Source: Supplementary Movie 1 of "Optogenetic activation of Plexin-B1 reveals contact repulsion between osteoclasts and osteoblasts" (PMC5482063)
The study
The authors culture mouse bone-resorbing cells (osteoclasts) together with bone-forming cells (osteoblasts), film them live, and study how one cell type affects the movement of the other and which signals are involved.

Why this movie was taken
It is the first, basic look at the two primary cell types in one dish. Bone marrow macrophages from mice were differentiated in culture into osteoclasts, which are large cells with several nuclei; primary osteoblasts from mouse calvaria (skull bone) were then laid over them. No genetic change or drug treatment is described for this movie. It is a single grey panel that looks like phase contrast, the method the paper gives for its osteoclast co-cultures (10x objective); there are no fluorescent markers. The printed clock runs from 00:00:00 to 05:00:00, read here as hours:minutes:seconds, so 61 frames would be about 5 min apart. A white scale bar is drawn at lower left; its length is not stated in the text available.

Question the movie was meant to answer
How do osteoclasts and osteoblasts behave when they lie next to each other in culture?

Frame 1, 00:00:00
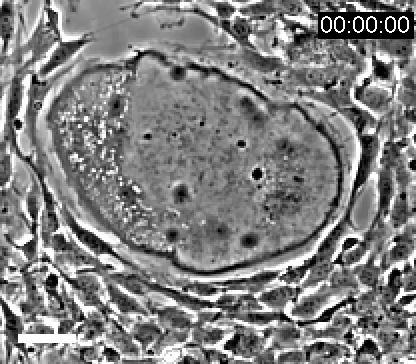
The system is a giant osteoclast enclosed by a crowd of much smaller cells, most of them probably osteoblasts from the overlay, with some unfused macrophages possibly among them. Osteoclasts form when macrophage-lineage precursors fuse under M-CSF and RANKL. On stiff surfaces, mature ones typically spread flat and hold on through a peripheral belt of podosomes, small actin-based adhesions, which they rebuild as they move. Osteoblasts make bone matrix and regulate osteoclasts through secreted factors and direct contact. The movie asks whether the two simply tolerate each other, or whether contact makes one retreat or move.

At the start the osteoclast is widely spread, with a smooth, mostly convex margin whose dark rim fits a thickened adhesive edge, though phase contrast cannot show podosomes. Its cytoplasm is polarised: refractile granules, probably vesicles, crowd one flank, while the rest is thin and even. Notches where these regions meet could mark a recent fusion or two apposed osteoclasts. Elongated cells lie parallel to the margin and curve around it, but a pale strip separates many of them from it. That strip may be a real gap, a thin lamella or partly phase halo. A more open area borders one side. One frame cannot tell whether the osteoclast made this clearing or the neighbours keep their distance.

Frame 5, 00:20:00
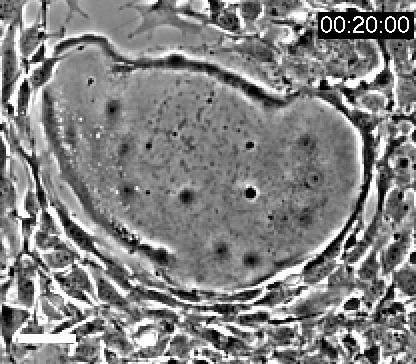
The osteoclast is spreading, but only along parts of its edge. Two flanks advance steadily into the pale strip and largely close it, so there the strip was at least partly usable space. Neighbouring cells along these flanks end up closely apposed to the osteoclast, and it shows no visible recoil from them. Late in the interval, a smooth lobe pushes out beside the more open area, while a thin neighbouring process that spanned this area disappears.

The advancing fronts look thin and smooth. The edges that hardly advance, by the notch and beside the granular flank, become thick and dark. Probably actin-driven protrusion and new podosomes extend the fronts while the lagging edges contract or pile up cytoplasm; the image cannot show this directly.

The refractile granules thin out and the sector boundary fades, which favours one continuous cell over two apposed osteoclasts. Vesicles may be dispersing or adding membrane, or flattening may have changed their contrast.

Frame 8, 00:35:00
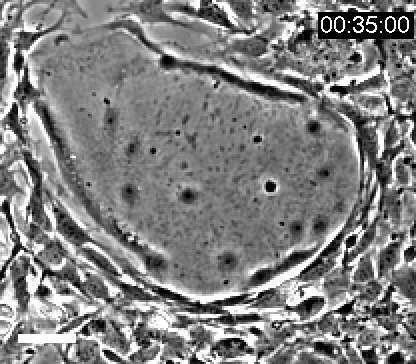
The osteoclast now concentrates its spreading on one lobe, which widens quickly beside the open area and gains roughly half a scale bar on either side in 15 minutes. Its leading rim becomes very faint, and the dark spots in the main body, some possibly nuclei, do not follow it. This fits a thin lamella driven by local actin assembly rather than bulk cytoplasm flow. The lobe also spreads sideways, replacing the adjacent stretch of thick, dark edge.

Other edges behave differently. The far notch flattens, leaving a straighter, thick border that is perhaps under tension, and a dark band builds along the flank opposite the lobe. The osteoclast may be stalling or gathering cytoplasm there, but that margin has not clearly withdrawn.

Small cells beside the lobe shift or narrow as it reaches them; pushing, active retreat and partial overlap all remain possible. Elsewhere, neighbours stay aligned with the osteoclast. Along the granular flank they have drifted outward by roughly a tenth of a scale bar since the start, while the osteoclast's edge there hardly moves, so the pale strip persists and widens slightly. This could be slow withdrawal from the osteoclast or general migration; it is not abrupt recoil.

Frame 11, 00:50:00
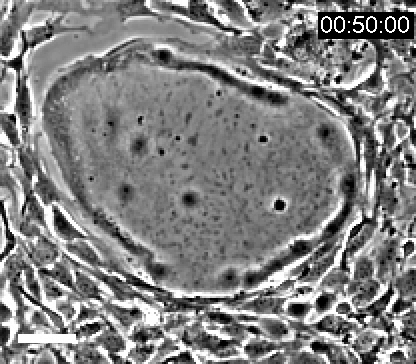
The osteoclast has reversed: its newly spread lobe collapses. Just after the lobe reaches the small cells beside the open area, its faint rim becomes a crumpled double contour within five minutes, then draws back about half a scale bar into a rounded, thick, granular edge. Actomyosin contraction and podosome loss probably drive this, with the folds being thin lamella not yet taken in.

Contact with those cells could be the trigger, but the lobe also withdraws where it faced open space, and long-standing contacts elsewhere caused nothing comparable, so self-driven cycling remains possible. The neighbours it touched stay put, leaving a clear gap.

On the opposite flank, the dark band lengthens, and several dark spots, probably nuclei, drift toward it and some join it. This supports the earlier idea of gathering cytoplasm. Part of that margin now does pull in modestly, and slender neighbours move up behind it, so they show no avoidance of the osteoclast.

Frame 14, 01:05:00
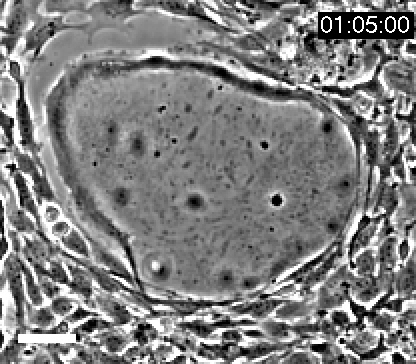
The osteoclast is trading edge between flanks: one re-spreads while others contract. On the flank opposite the collapsed lobe, the dark band breaks up within five minutes and the margin moves out again, thin and smooth, against the slender neighbours. The pull-in there was thus brief and reversible, probably local contraction relaxing as adhesion and protrusion resume.

Toward the open area, the osteoclast takes in its crumpled lamella and forms a continuous thick, dark edge that retreats only slowly. Thickening spreads down the adjoining flank. At that flank's far end, the margin pulls into a concave, straight, dark edge ending at a point that scarcely moves, which suggests tension against a persistent adhesion.

Neighbours across the open area extend thin, scalloped lamellae toward the osteoclast, so they are not fleeing. One small cell beside the contracting flank rounds up and then becomes two round bodies, probably by division, though apoptotic fragmentation is not excluded.

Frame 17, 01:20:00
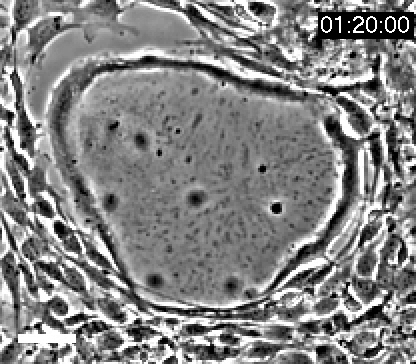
The osteoclast contracts again along the flank opposite the collapsed lobe, so the re-spreading there lasted only minutes. A thick, dark band appears within five minutes, takes in several probable nuclei, and becomes continuous along the flank. The margin pulls in by up to roughly a third of a scale bar, unevenly. Repeated swings at one site favour a local cycle of protrusion and actomyosin contraction, though neighbour contact could still trigger each reversal. Pale gaps open as the margin leaves its neighbours. Thin strands across them could be retraction fibres or neighbours' processes.

Elsewhere, the concave edge moves outward and straightens, so its tension has probably eased, while the thick edge by the open area nearly stops retreating. Neighbours along the old lobe's side have by now moved outward about a third of a scale bar since the start, mostly while the osteoclast's visible edge there stood still. That edge therefore did not simply push them; short-range repulsion, an unseen lamella or wider migration could explain it. Fine rod-like organelles now line up radially toward the contracting flank, perhaps mitochondria or tubular vesicles on microtubules.

The two round bodies flatten into a pair of elongated cells, which strongly favours division over apoptosis.

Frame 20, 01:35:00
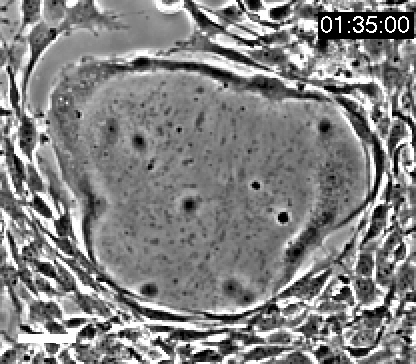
The osteoclast spreads again along the flank that had just contracted, so protrusion and contraction keep alternating at this site. Re-spreading starts at the flank's two ends rather than everywhere at once: the end far from the open area reaches its neighbours within ten minutes, then the thin, smooth lamella extends along the flank. One stretch still lags as a concave edge over a pale gap. This sequence fits protrusion and adhesion propagating along the margin, probably as contractility relaxes locally. The dark band persists as a granular ridge behind the new lamella, so the edge advances ahead of the thick cytoplasm, which then disperses.

Across the cell, the lower part of the opposite flank advances by almost half a scale bar, leaving a notch above it. It takes up the strip that its neighbours had widened by moving outward earlier. The thick rim by the open area flattens into a broad granular zone without clearly advancing. Meanwhile, the radial organelle array fades.

Slender neighbours again lie curved against the advancing osteoclast. Renewed contact produces no immediate recoil, which weakens contact as a sufficient trigger for contraction.

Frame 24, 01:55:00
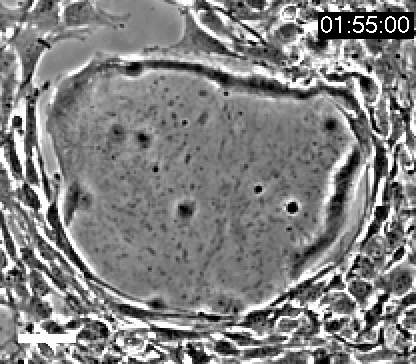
The osteoclast's contraction is travelling along its margin instead of switching on and off across the whole flank. Opposite the collapsed lobe, the lagging concave stretch fills in from its end far from the open area by 01:45. Meanwhile, the adjoining stretch, which had just re-spread smoothly against its neighbours, thickens and pulls away. By 01:55 it is a broad, dark band behind a pale gap, and the band has begun to extend back along the newly filled stretch. Protrusion and contraction thus swap places between adjacent stretches within 10 to 15 minutes, probably through waves of actomyosin tension and podosome turnover. The pale strip might still contain thin lamella.

On the side of the old lobe, the dark notch largely fills out and the flank reaches the aligned neighbours, leaving a small granular patch. Those neighbours now lie about half a scale bar further out than at the start. They moved ahead of the osteoclast at first, so they may have yielded space rather than been pushed. The edge nearest the open area only straightens. Neighbours beside the contracting flank remain largely in place and do not immediately close the gap, so their pushing is an unlikely cause. A contact signal remains possible.

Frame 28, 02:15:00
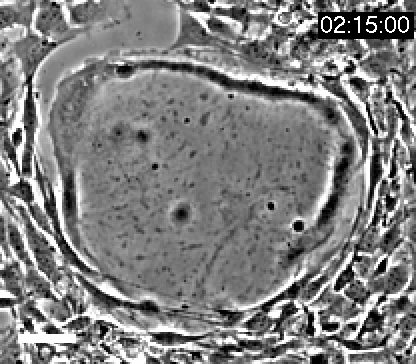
The osteoclast's contraction keeps travelling along the flank opposite the old lobe. Within five minutes, the dark band extends into the stretch that had just filled in, and this edge draws inward while the earlier contracted part straightens. The pale gap lengthens; then, by 02:15, the band breaks up at the end far from the open area and the margin moves out again. A round intracellular granule meets the edge at about 02:05, then lies inside it as spreading resumes, which confirms that the boundary itself swings in and out.

Contraction also appears elsewhere. On the old lobe's side, the dark notch elongates into a band, while at the opposite corner the edge thickens, takes in a probable nucleus and rounds off, perhaps as an adhesion releases. Simultaneous bands on separated flanks suggest several local actomyosin cycles rather than one wave.

The open area extends into a smooth lane beside the osteoclast as its pointed edge and a neighbour's processes withdraw. Contact signalling or independent movement could explain this; most neighbours stay aligned.

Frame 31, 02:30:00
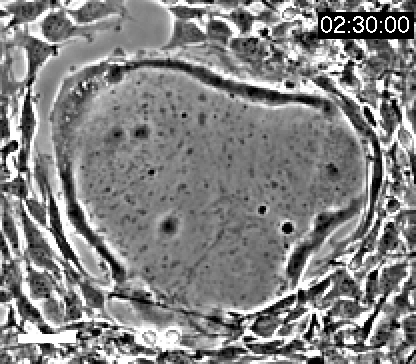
The osteoclast completes another spread-and-contract cycle on the flank opposite the old lobe. By 02:20 the dark band has broken up and the margin has swept out to its neighbours. Discrete dark spots, probably nuclei, stay behind the new edge, which supports the idea that the band holds gathered nuclei and thick cytoplasm. The edge stays extended through 02:25. By 02:30 one stretch has pulled in by up to about half a scale bar and the nearest probable nuclei seem to have joined its new band, while the adjoining stretch remains spread. The cusped, double-arc outline suggests strong local actomyosin tension between points that still adhere.

On the old lobe's side, the band lengthens more gradually and the margin leaves its aligned neighbours, opening a pale gap. The different speeds again favour locally controlled cycles. Neighbours keep their alignment and scarcely follow the edge, so their pushing is unlikely, though contact could still tune the timing.

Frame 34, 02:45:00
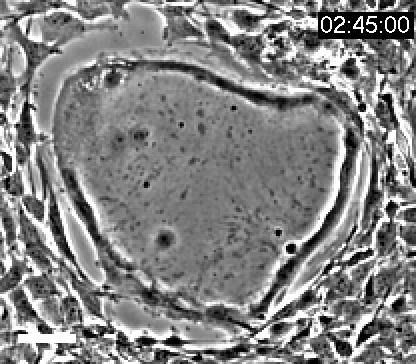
The osteoclast's contraction spreads along the flank opposite the old lobe while the first contracted stretch partly relaxes. By 02:35 the cusped arcs have smoothed into one taut edge. The dark band then runs into the neighbouring stretch, which had still been spread at 02:30, takes in a probable nucleus there and draws the margin inward by about a third of a scale bar. By 02:45 the band spans almost the whole flank, from corner to corner. Probably actomyosin tension now pulls between adhesions persisting at these corners.

On the old lobe's side, the osteoclast fits a brief spread into the same interval. Part of the band breaks up by 02:35, a thin lamella crosses the gap to its neighbours, and by 02:45 it has withdrawn, with the gap reopened. This side can therefore reverse as fast as the other, so the earlier idea of a slower cycle here now looks wrong. The touched neighbours hardly move, so pushing remains unlikely. Along the lower edge, which had been advancing together with its neighbours, a second gap widens beneath a taut strand as the osteoclast draws back and they stay out.

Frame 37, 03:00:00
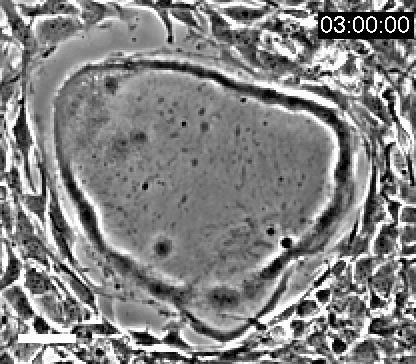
The osteoclast first contracts around most of its margin, then breaks out again at one corner. By 02:50 the separate dark bands have largely joined, and the corner next to the lower gap has come off its anchor point, trailing thin strands that are probably retraction fibres. The far corner rounds off too, so the corner adhesions suspected earlier were only temporary holds. A shared rise in actomyosin tension is possible, but linked local cycles would look similar.

By 03:00 the detached corner pushes a smooth, rounded lobe past its old anchor, gaining over half a scale bar in five minutes. Probable nuclei stay behind, so lamella again outruns thick cytoplasm. A second thin lamella bulges from the adjoining flank, and the notch between them, beside the round granule, fits independently controlled sectors.

Thin, textured material fills the gap on the old lobe's side, either osteoclast lamella or neighbours creeping in. Across the open area, a neighbour extends a new process toward the osteoclast, again showing no avoidance.

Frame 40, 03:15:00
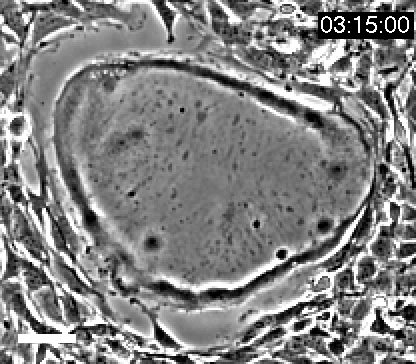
The osteoclast collapses its new corner lobe while the second lamella carries on spreading, so the two sectors again run separate cycles. By 03:05 both have widened and probable nuclei have separated from the broken-up band. By 03:10 a taut, dark edge forms from the notch along the lobe and the lobe's tip crumples. By 03:15 the lobe is gone: its margin has pulled back roughly two-thirds of a scale bar and left a wide gap. Local actomyosin contraction probably started near the notch, because the band then extends past it into the lower part of the second lamella, and the round granule meets the edge again.

The upper part of that lamella stays pressed against its neighbours, so contact alone does not force withdrawal. Fine organelles line up radially toward the contracting flank, as before. Neighbours leave most of the gap open, though one spans part of it with a thin process. A small cell across the opposite gap rounds up, possibly for division.

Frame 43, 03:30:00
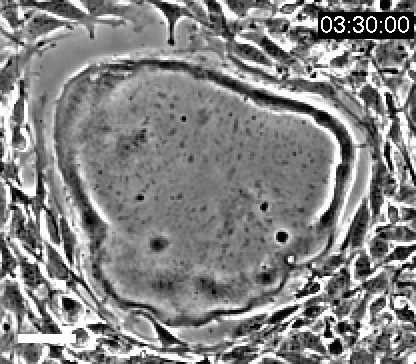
The osteoclast again trades edge between sectors: its second lamella collapses while the recently collapsed corner re-spreads. Within five minutes the dark band runs through the lamella's upper part, still spread at 03:15. By 03:25 the band has taken in probable nuclei, and by 03:30 it forms one taut arc, withdrawn by about a third of a scale bar and trailing a thin strand, probably a retraction fibre. Because this stretch had been touching its neighbours, a delayed contact signal remains possible, so its earlier persistence excluded only immediate withdrawal.

Re-spreading begins at one end of the contracted corner by 03:25, then sweeps along the lower edge by 03:30, reaching a neighbour's process. Probable nuclei separate from the dispersing band, and the round granule again lies inside the edge. A notch beside it divides the opposing behaviours, supporting local control of actomyosin and adhesion.

The small rounded cell becomes two round bodies by 03:20, which then lose their rounded shape, favouring division.

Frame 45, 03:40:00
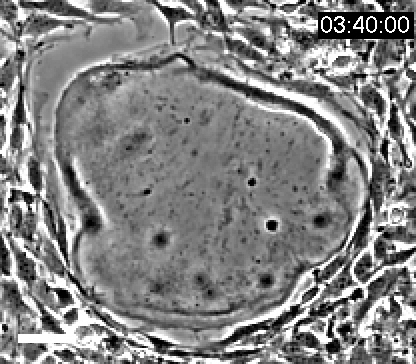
The osteoclast now re-spreads on both sides of the corner, and a wave of protrusion replaces the contracted state. By 03:35 the lower edge has swept smoothly out to its neighbours, and spreading has carried on past the notch into the second lamella. By 03:40 it has climbed the flank, gaining about a third of a scale bar. The notch therefore does not fix a boundary between sectors. The dark band retreats ahead of this front and a probable nucleus separates from it, while the upper flank stays contracted. On the old lobe's side, the lower half of the band also gives way to a rounded lamella by 03:40.

The lower edge, the first to reach its neighbours, then develops a double contour and pulls back slightly. Because the first lobe crumpled similarly before collapsing, this may be early withdrawal, either self-timed or contact-triggered. As this lamella arrives, the neighbour's long process in the lower gap is reduced to a dark stub by 03:35. This may be retraction on contact, though the lamella could be hiding part of it.

Toward the open area, the osteoclast raises a small peak near another neighbour's process tip. Neither visibly recoils.

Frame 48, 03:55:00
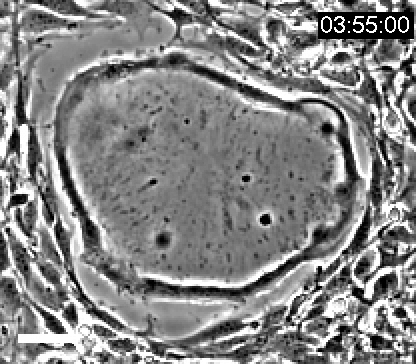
The osteoclast now shows protrusion and contraction following each other round its margin. The lower edge's double contour was indeed the start of withdrawal. By 03:45 its inner contour is thickening, and by 03:50 a dark band has taken in several probable nuclei and runs past the notch. By 03:55 the lower edge is roughly half a scale bar back. The rounded lamella on the old lobe's side folds and collapses last, leaving a granular corner.

Meanwhile, the protrusive front keeps climbing the opposite flank and rounds out its upper corner, while contraction reaches the stretch behind it within about 10 minutes. This order fits coupled waves of actin protrusion, then actomyosin tension and adhesion loss. Delayed contact signalling would give a similar order, since edges that touch first withdraw first.

Neighbours leave most of the gap open. Now that the lamella has drawn back, only a thin spur, much shorter than the earlier process, stands in the lower gap. The neighbour therefore really lost much of that process around the time of contact, which fits local repulsion, though crushing or an independent retraction is possible. Toward the open area, the osteoclast's small peak is lost by 03:45, yet the process there persists, so contact or near contact does not always have this effect.

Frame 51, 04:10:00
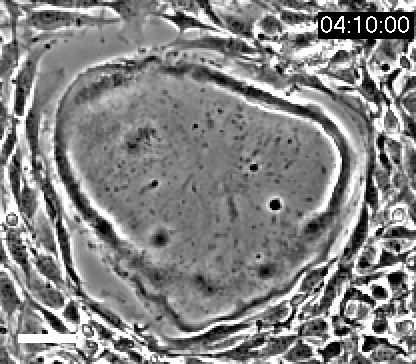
The osteoclast first contracts around nearly its whole margin, then breaks out along the lower edge, repeating the sequence seen near 03:00. By 04:00 the upper corner, the last lamella to round out, is collapsing. By 04:05 its notch has smoothed into a continuous dark band about a third of a scale bar further in. Meanwhile, a thin irregular flap lies outside the lower band at 04:00, either leftover lamella or early protrusion, and new lamella extends there by 04:05, gaining over half a scale bar. By 04:10 spreading has swept toward the opposite flank, and probable nuclei separate from the dispersing band.

The lower edge has now broken out at about 03:00, 03:30 and 04:05, some 30 to 35 minutes apart, which favours an internal cycle of actin protrusion and actomyosin contraction, although delayed contact signalling could help pace it. The lamella's other side stays folded beside an open gap.

Toward the open area, the osteoclast's band becomes a granular ridge behind a thinner edge, suggesting slight re-spreading. In the lower gap, the neighbour's spur reaches toward the osteoclast at 04:00 and is then lost as the lamella arrives, echoing the loss near 03:35. The neighbouring cell bodies do not visibly recoil.

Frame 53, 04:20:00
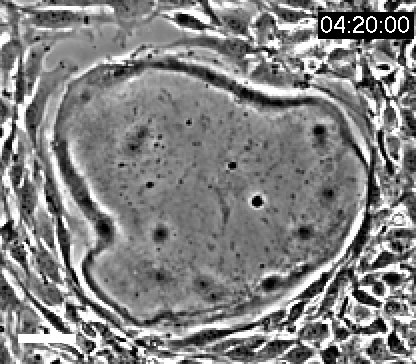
The osteoclast carries its protrusive wave from the lower edge round both sides, while contraction already begins to follow. By 04:15 the flank opposite the old lobe has swept out to its neighbours as a smooth lamella. Its dark band breaks into separate probable nuclei, again fitting released cytoplasm. On the other side, the fold beside the open gap unfurls into a rounded lamella that gains most of a scale bar by 04:20 and nearly fills the gap. A sharp notch, with a probable nucleus beside it, separates this from the still-contracted flank.

By 04:20 the lower edge, first to spread, shows a double contour and a new dark band that takes in a probable nucleus, as before earlier collapses. The upper corner, spread only five minutes earlier, also thickens, while the flank between stays against its neighbours. Delay since spreading therefore cannot alone set contraction timing; local actomyosin tension or contact may tune it. Neighbours beside the spreading edges scarcely move, but toward the open area one pushes a broad lamella into the smooth lane beside the osteoclast, stopping short of its edge.

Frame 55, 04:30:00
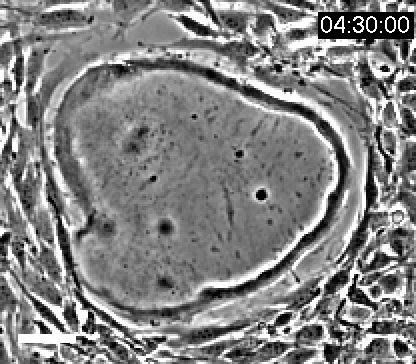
The osteoclast collapses its recent lamella along the lower edge and the flank opposite the old lobe, while still spreading on the old lobe's side. By 04:25 the bands begun at the lower edge and upper corner have extended into the flank between them and appear to take in several probable nuclei. A faint outer contour and the pointed corner still reach toward the neighbours, so thick cytoplasm withdraws before the thin edge. By 04:30 the corner has released and rounded off, leaving one continuous band up to roughly half a scale bar further in. Contraction converging from two sites fits linked local actomyosin cycles better than a single one-way wave.

Neighbours stay aligned and leave most of the gap open; thin strands there could be retraction fibres or neighbours' processes. Organelles again point toward the contracted margin.

On the old lobe's side, the lamella narrows the notch to a slit, the band above broadens and edges outward, and a probable nucleus separates. The lobe's lower margin is already thickening, perhaps the next part to withdraw.

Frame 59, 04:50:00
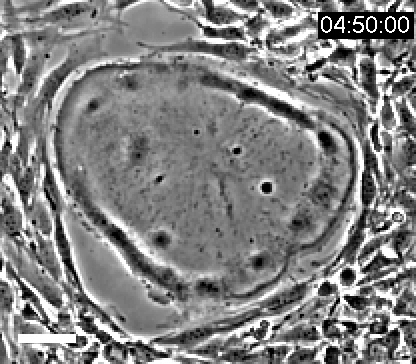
The osteoclast again trades edge between opposite sides: its lamella on the old lobe's side collapses, then the flank across the cell breaks out. At 04:35 a fold runs down from the notch. By 04:45 it has become a taut, dark band up to about a scale bar further in, probably through actomyosin contraction and adhesion loss. Neighbours there leave the gap open.

The other flank stays contracted until 04:45, then spreads by up to a third of a scale bar within five minutes, releasing several probable nuclei from its band. Its new edge dents at a thin strand bordering a pale sheet, perhaps a neighbour's lamella or a persistent adhesion that locally restrains it. The lower edge there re-spreads about 45 minutes after its last outbreak, so the 30- to 35-minute spacing noted earlier is looser than it seemed.

Toward the open area the band disperses into a thin edge. Beside it, a neighbour has moved into the formerly open lane and lies elongated along the osteoclast, separated by a narrow pale strip, so here neighbours do occupy adjacent space. Two small cells beside the spreading flank appear rounded at 04:50, possibly from division.

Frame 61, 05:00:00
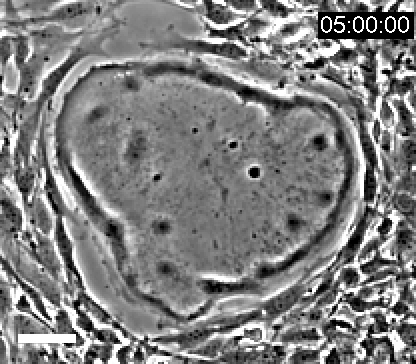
The osteoclast trades edge once more: the flank opposite the old lobe contracts while the corner on the old lobe's side, collapsed only at 04:45, breaks out. By 04:55 the lower half of that corner's band has broken up, freeing a probable nucleus. By 05:00 a thin, pointed lamella has crossed up to roughly half a scale bar of the gap toward the neighbours.

The opposite flank is still spreading at its upper corner at 04:55. By 05:00 a dark band lines it, with most probable nuclei still separate and only one apparently gathered in. The lower edge pulls in, and the dent by the thin strand smooths out, so any restraint there was brief. Probably actomyosin tension rises locally before much cytoplasm gathers.

The two small rounded cells lose that shape, which is consistent with division.

Across the five hours, the osteoclast keeps cycling within one clearing. Neighbours below and on the old lobe's side yielded about half to one scale bar early on and never took it back, while at the open area a neighbour moved up and now lies along the osteoclast behind a narrow pale strip. Without a perturbation, repulsion, general migration and the osteoclast's own rhythm cannot be separated.

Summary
A multinucleated osteoclast stayed in one clearing for five hours among smaller, mostly elongated cells, probably osteoblasts, while its margin alternated between spreading and contracting. From 00:00 to 00:35 it mainly spread and its refractile granules dispersed. At 00:50 its lobe beside the open area collapsed within minutes of reaching neighbours. From about 01:05, stretches of margin advanced as thin lamella, then thickened into dark bands and withdrew, often within 10 to 15 minutes. Contraction travelled along the edge (01:55, 02:15) and twice involved nearly the whole margin (about 02:50 and 04:00 to 04:05), each time followed by a breakout at the lower edge. Probable nuclei entered contracting bands and separated from them on re-spreading.

Actin-driven protrusion, actomyosin contraction and podosome turnover probably power this cycle, though none is labelled. Neighbours stayed aligned with the margin, but those below and on the old lobe's side moved outward by about half to one scale bar, mostly in the first half of the movie. Some neighbours probably divided, and one entered the open lane after about 04:15.

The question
The movie answers this partly. The two populations meet repeatedly yet stay segregated. Osteoclast lobes often withdraw after reaching neighbours (00:50, 03:15, 03:55), but some contacts last longer, and the 00:50 lobe also withdrew where it faced open space. Neighbours seldom recoil abruptly. Some yield ground slowly, on the old lobe's side before the osteoclast's visible edge advances (by 01:20), and do not return when it withdraws (02:45, 03:55, 05:00). One loses a long process as the osteoclast's lamella reaches it (03:35). These fit short-range repulsion. Against a simple rule, another process survives a near contact (03:40), and a neighbour settles along the osteoclast behind a narrow strip (04:50).

In living mouse skull, osteoblasts and osteoclasts mainly occupy discrete territories, with limited contacts [PMC5775424]. In other work, osteoclast semaphorin 4D acts through plexin-B1 on osteoblasts [PMC4766104]. This movie cannot identify a signal, or separate contact responses from the osteoclast's own rhythm.

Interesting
1. The lower edge repeatedly broke out, at about 03:00, 03:30, 04:05 and 04:50, and the flank opposite the old lobe re-spread about every 30 to 45 minutes from 01:00. This could be an internal cycle of protrusion and contraction, with contact adjusting its timing. Recurrence is clear; regularity and cause are uncertain. Film solitary osteoclasts with actin and myosin reporters, with and without Rho-kinase inhibition, then add osteoblasts locally.

2. Probable nuclei join bands during contraction and separate during spreading (02:20 to 02:30, 03:25 to 03:30). Cytoplasmic flow or microtubule links could move them together with the radial organelles. I am confident of the movement, moderately so that the spots are nuclei. Label nuclei, microtubules and mitochondria, and depolymerise microtubules.

3. Neighbours on one side move away before the osteoclast's visible edge advances (by 01:20), and leave the vacated space largely empty later (02:45, 03:55, 05:00). A repulsive cue, unseen lamella, pushing along the lower edge or general migration could explain this. The displacement is clear, the cause open. Label both membranes and compare semaphorin 4D-deficient osteoclasts or plexin-B1-deficient osteoblasts with controls.

